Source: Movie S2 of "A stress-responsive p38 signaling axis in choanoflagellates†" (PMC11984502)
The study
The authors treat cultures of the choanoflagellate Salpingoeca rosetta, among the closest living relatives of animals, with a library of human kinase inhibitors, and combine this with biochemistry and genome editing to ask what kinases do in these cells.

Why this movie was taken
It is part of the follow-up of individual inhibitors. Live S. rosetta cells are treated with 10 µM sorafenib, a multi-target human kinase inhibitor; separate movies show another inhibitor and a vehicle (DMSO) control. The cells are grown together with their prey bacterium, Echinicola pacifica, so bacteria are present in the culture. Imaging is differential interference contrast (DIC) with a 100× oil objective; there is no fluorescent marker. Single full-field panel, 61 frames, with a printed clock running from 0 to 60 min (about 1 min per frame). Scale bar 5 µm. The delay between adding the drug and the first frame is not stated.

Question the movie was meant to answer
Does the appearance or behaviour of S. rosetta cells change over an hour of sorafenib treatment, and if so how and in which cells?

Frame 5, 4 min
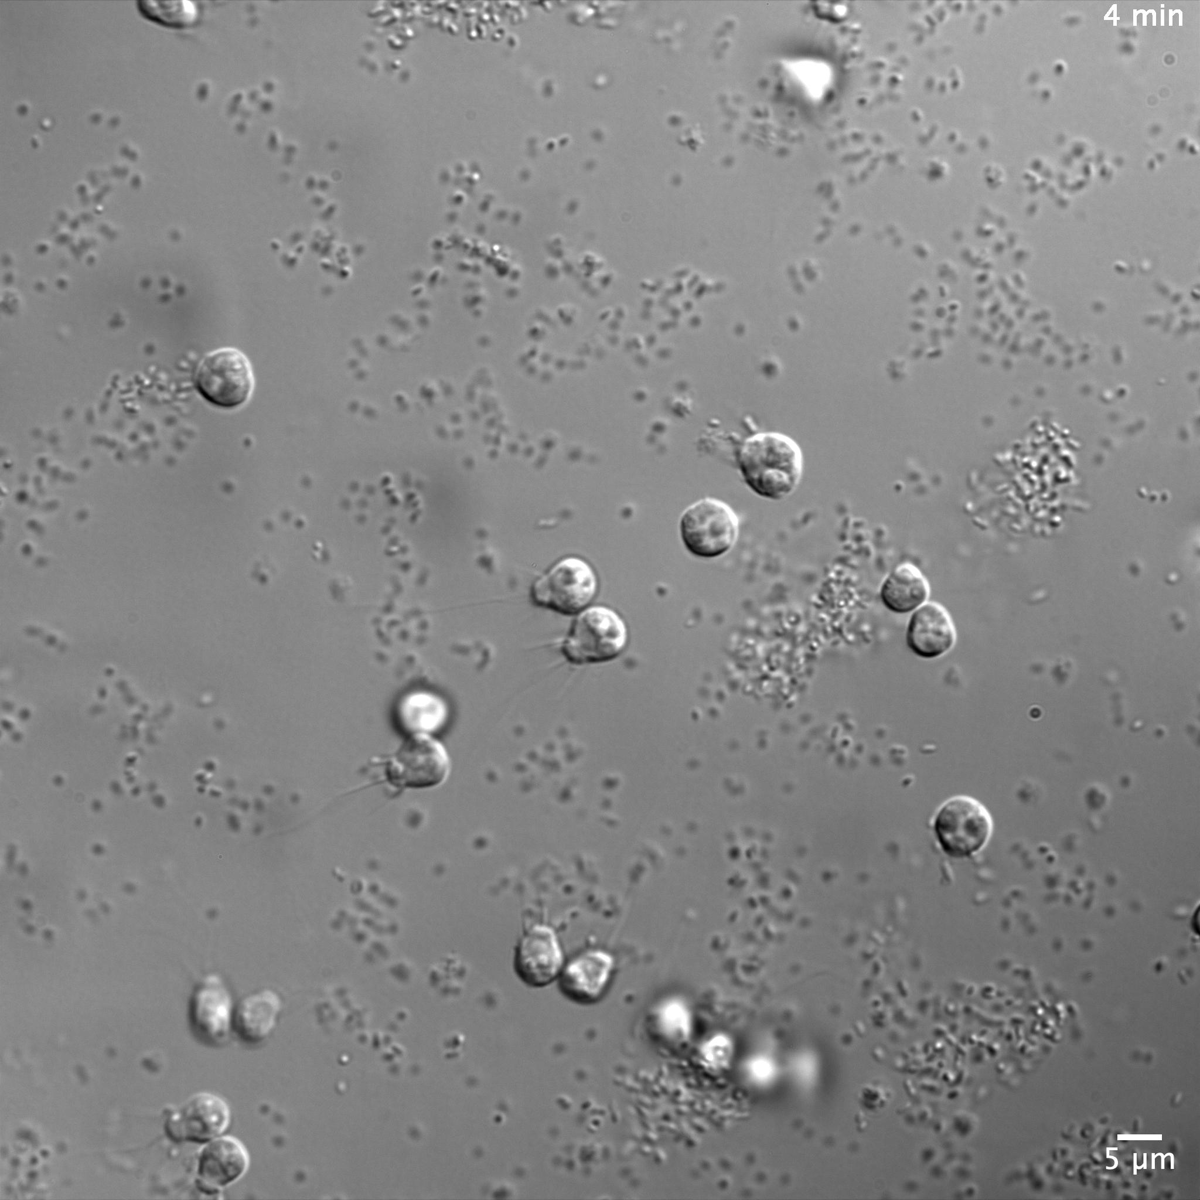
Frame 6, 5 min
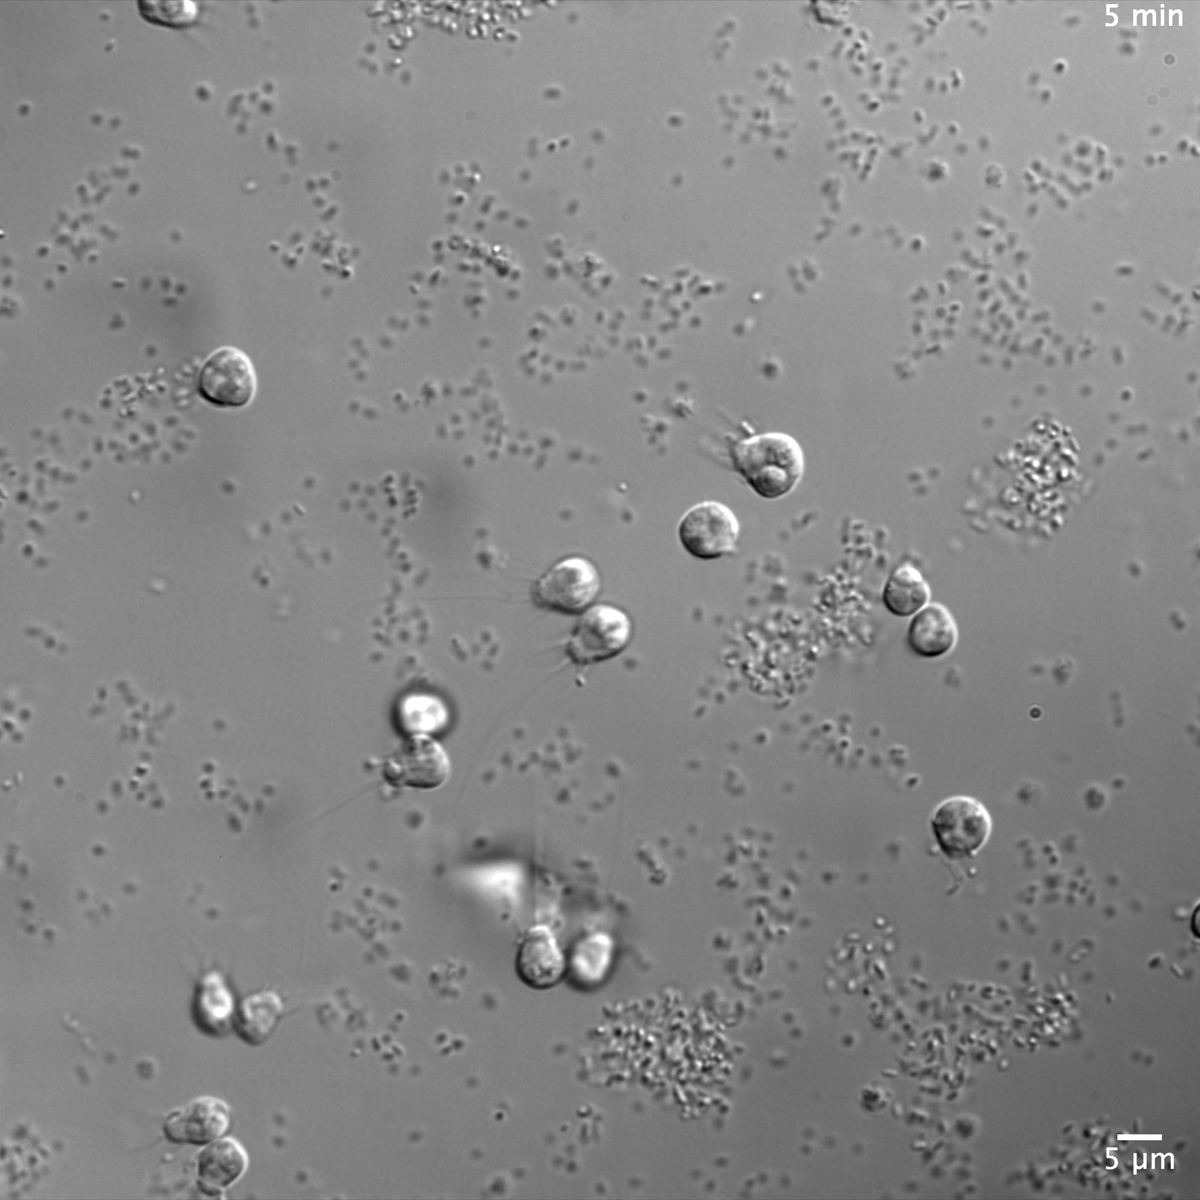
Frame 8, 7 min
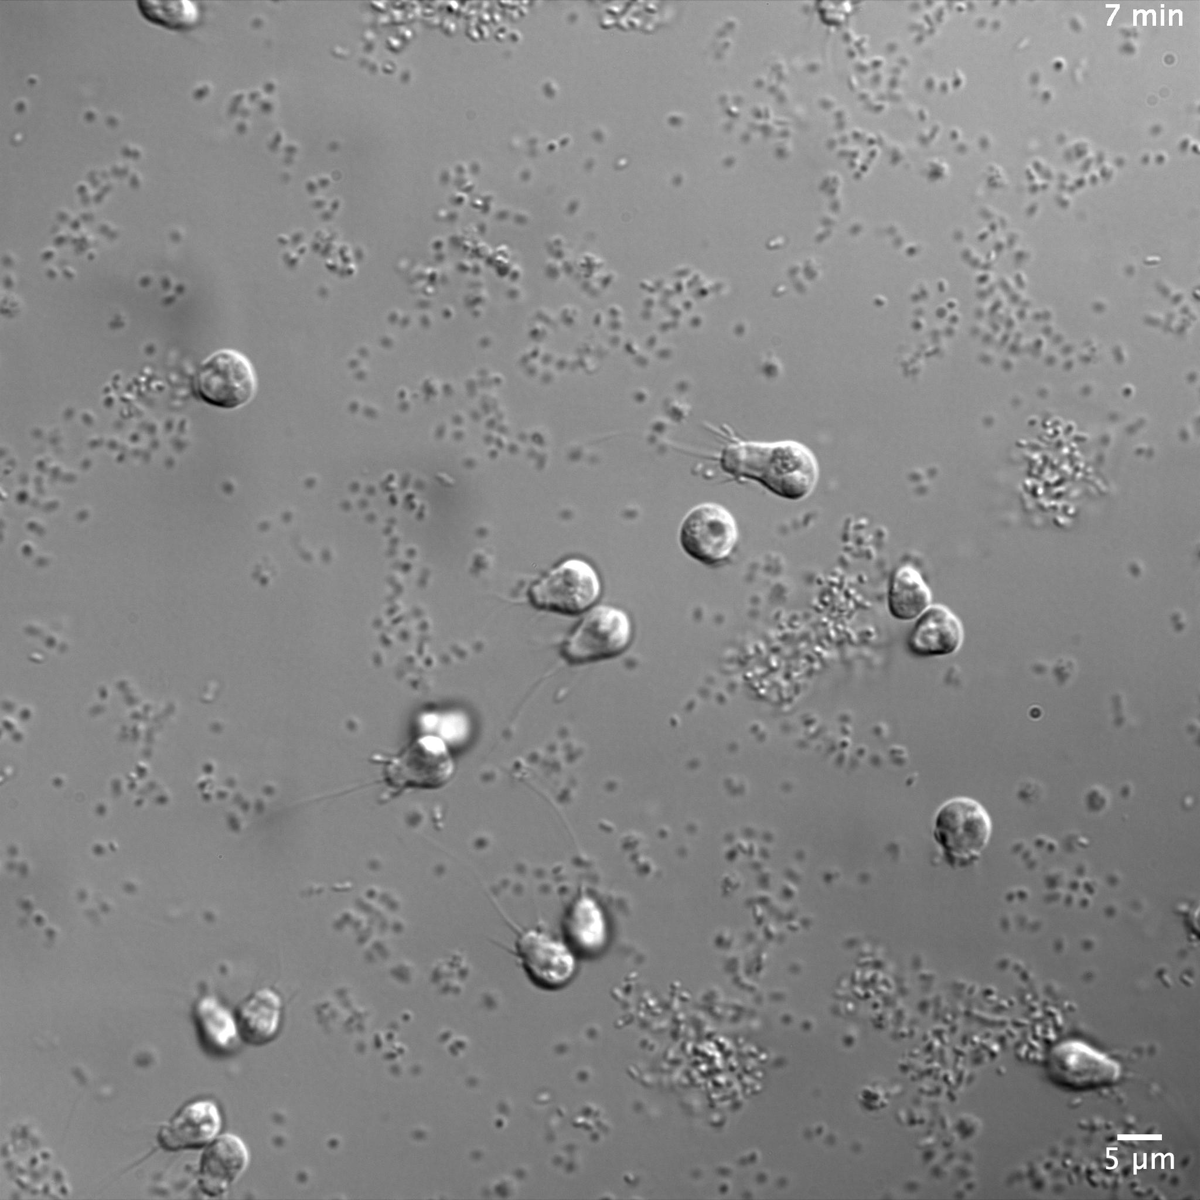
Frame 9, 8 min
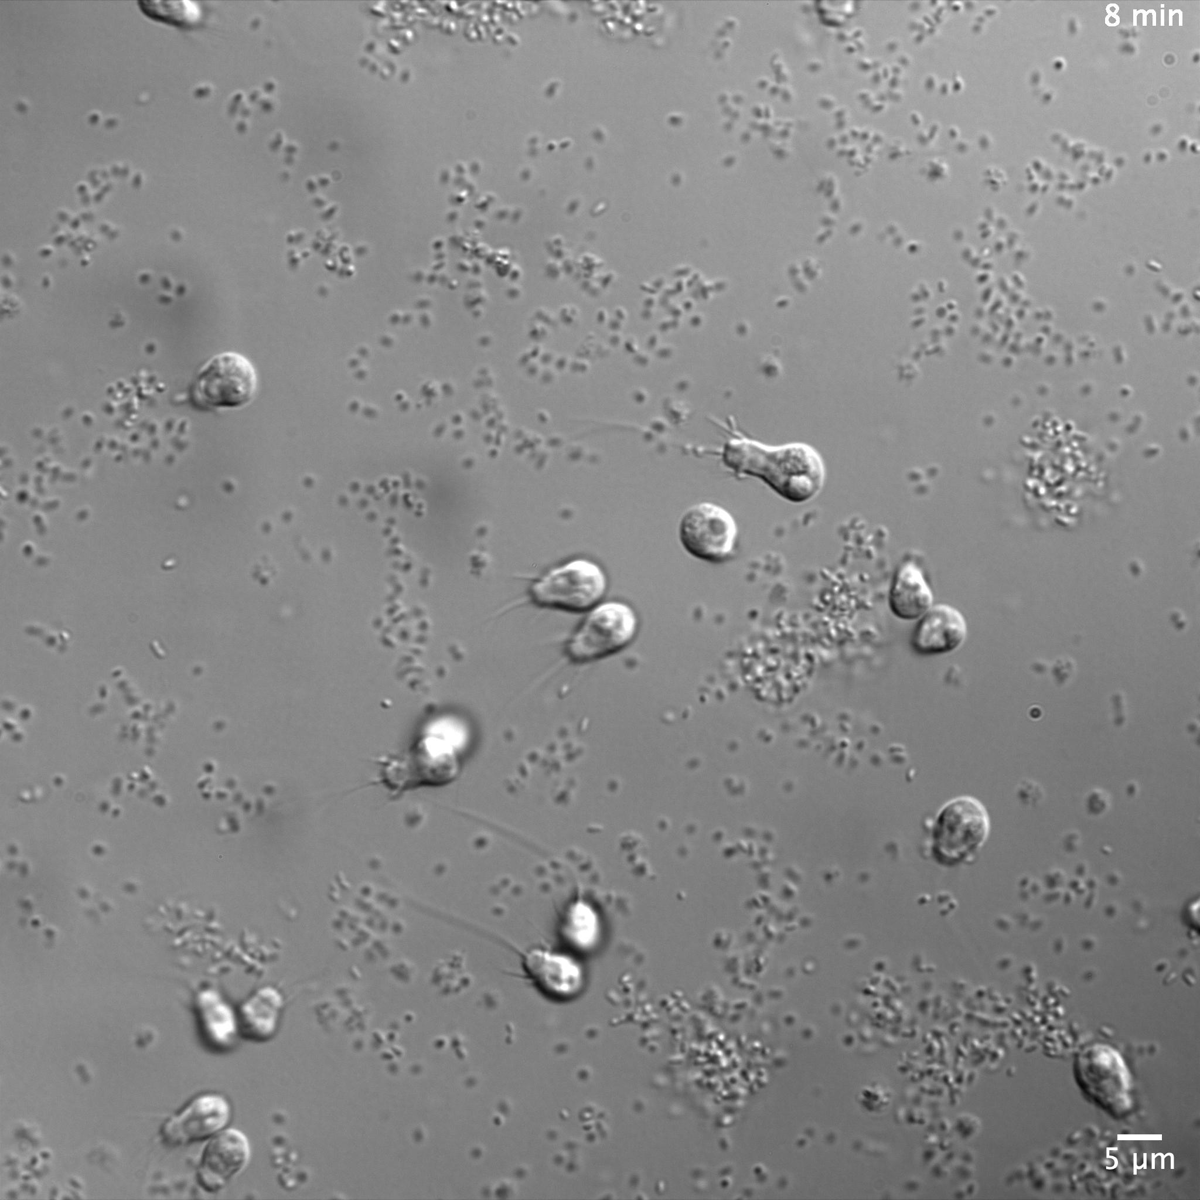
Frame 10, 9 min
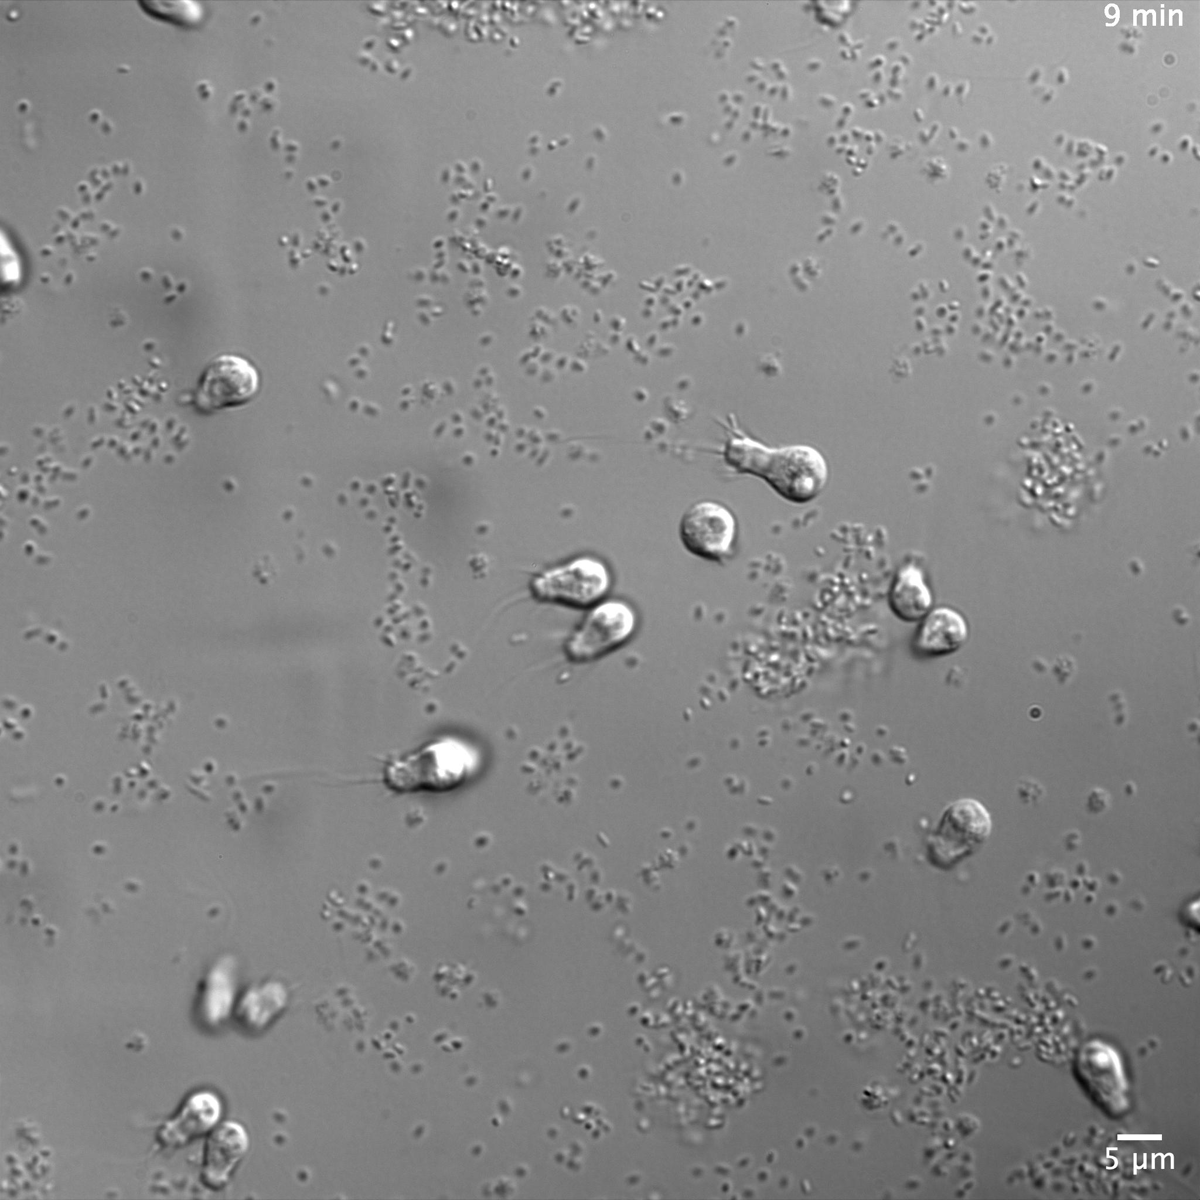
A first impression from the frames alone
Staggered, reversible apical necks in most settled cells. Seen: round or ovoid cells become pears or flasks with blunt apical necks between about 4 and 14 min, each on its own schedule, and most shorten again by 16-29 min. The flask does this with its collar side-on, so rolling alone is a poor explanation. The flagellum stays, so this is not the blebbing, flagellum-retracting state known under confinement. Established: choanoflagellate shape and collar depend on cortical actin. Inference: a transient contractile or cortical response, possibly adaptation to kinase inhibition. Mounting, light or an unknown time since drug addition could also start it.

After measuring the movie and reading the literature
Drug-treated choanoflagellates grow necks that later shorten
In one recording of choanoflagellates in the kinase inhibitor sorafenib, 10 of 12 cells that could be judged became pear- or flask-shaped at the collar end, and 6 of the 7 followed long enough shortened again within about half an hour; the paper reports the elongation but, in the passages read, not the shortening.

What could not be tested comes first. There is no pre-drug baseline, matched vehicle movie, second sorafenib field or cytoskeletal marker, so cause and mechanism are inference. The one control test I could run was mixed.

Choanoflagellates are normally round or egg-shaped, with a flagellum ringed by a collar at one end. Here 10 of 12 cells that could be judged have a pear or flask shape at that end; in 8 the change is seen on film, and about 6 have a real waist. Of seven followed to at least 25 min, six shorten. The exception is the pivoting cell, which keeps its neck to about 45 min. Five cells cannot be scored for reversal.

The clearest is the vacuole-bearing flask: 10.3 µm, then 13.4 µm at 7-9 min, then 10.4 µm by 20-25 min. Its collar stays side-on, and volume of revolution is constant while the body narrows, so it is not simply turning. It later elongates again without a neck, to 11.7 µm. Three other measured cells peak later and round by 33-45 min. In the upper-left and isolated cells apparent volume falls without the body widening, so tilt may contribute.

The controls weaken the drug claim. None of four vehicle and five glesatinib cells grows a stalk. But one of the four vehicle cells is pear-shaped from the start, with aspect ratio up to 1.52, overlapping the peaks of three of the four measured sorafenib cells, and it is round by 75 min. Some sorafenib cells already had lumps at time zero. The outlining in a check also clips necks, so absence of stalks rests on eye. I put sorafenib as trigger at about 0.65. Contraction and 'adaptation' are untested, and the retained flagellum does not exclude the amoeboid switch.

The paper already reports the core: sorafenib induces 'cell body elongation', and 'most cells elongate and extend filopodia'. Figs 1 and 2 do not measure shape. Shortening and staggering are absent from the passages read, though the published crop S3 shows the flask shortening. The nearest other paper opened, on the confinement-induced amoeboid switch, differs in trigger and form. Searches found no other kinase-inhibitor shape response in choanoflagellates.

So this is a real, largely reported effect with one unreported feature, transience, in a single field. Drug addition on the stage with matched vehicle and 3D membrane and actin imaging would settle it.

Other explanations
1. Rolling or tilt. Excluded as the main cause only in the flask. In the upper-left and isolated cells volume of revolution falls (181 to 168; 165 to 155 µm3) without the body widening. A check shows the upper-left neck broadening into the body, which favours retraction. Main cause overall: 0.15.
2. Mounting, settling or light response, or normal shape variation. One of 4 DMSO cells is pear-shaped from 0 min and rounds over 75 min. Against: no DMSO or glesatinib cell goes from round to stalked. The controls differ in frame rate and imaging setting. 0.25.
3. Confinement-type amoeboid switch. Flagellum retention does not exclude it: PMC7895527 describes an amoeboflagellate stage. Against: one slow apical neck, and bodies 6-7 µm wide. 0.05.
4. Pre-division deformation, cited in PMC7895527 as rare. No followed settled cell divides. 0.03.
5. Exaggerated feeding pseudopod (PMC4012994). Here the whole apex narrows. 0.05.
6. Early toxicity or volume change. The flask's volume falls about 10% after 25 min; no lysis. May coexist. 0.15.

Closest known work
Nearest: PMC11984502 (source, opened): same cells, drug and elongation. Left as new: the shortening in 6 of 7 followed cells, the staggered timing, and the flask's second elongation.
PMC7895527 (opened at passages): confinement makes S. rosetta extend myosin-dependent blebs, reversed on release; differs in trigger, number and speed of protrusions, and usual flagellum loss. Cites rare transient deformation before division.
PMC4012994 (opened at passages): collar phagocytosis and pseudopods; no neck of the cell body found.
PMC4054682 (opened at passages): genome and cell differentiation; no relevant shape result found.
PMC12004702 (abstract only): links actomyosin contraction in Choanoeca flexa to a light-sensing phosphodiesterase; other species and stimulus.
Searches of open titles and abstracts found no other choanoflagellate shape change under a kinase inhibitor.

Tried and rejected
First segmentation had wrong seeds for two cells and merged bacteria; redone in 14, 32, 34. The lower-right mask always included bacteria; judged by eye. Outlines in a check followed halos and bacteria; discarded. A second method fits round glesatinib cells but is noisy in DMSO, fails on the upper DMSO right-hand cell from 35 min, and cuts off the sorafenib necks (flask AR 1.40 at 10 min against about 2.2), so it cannot itself rule out thin necks; absence of stalks in controls also rests on eye. Retained flagellum as an argument against the amoeboid state was dropped.

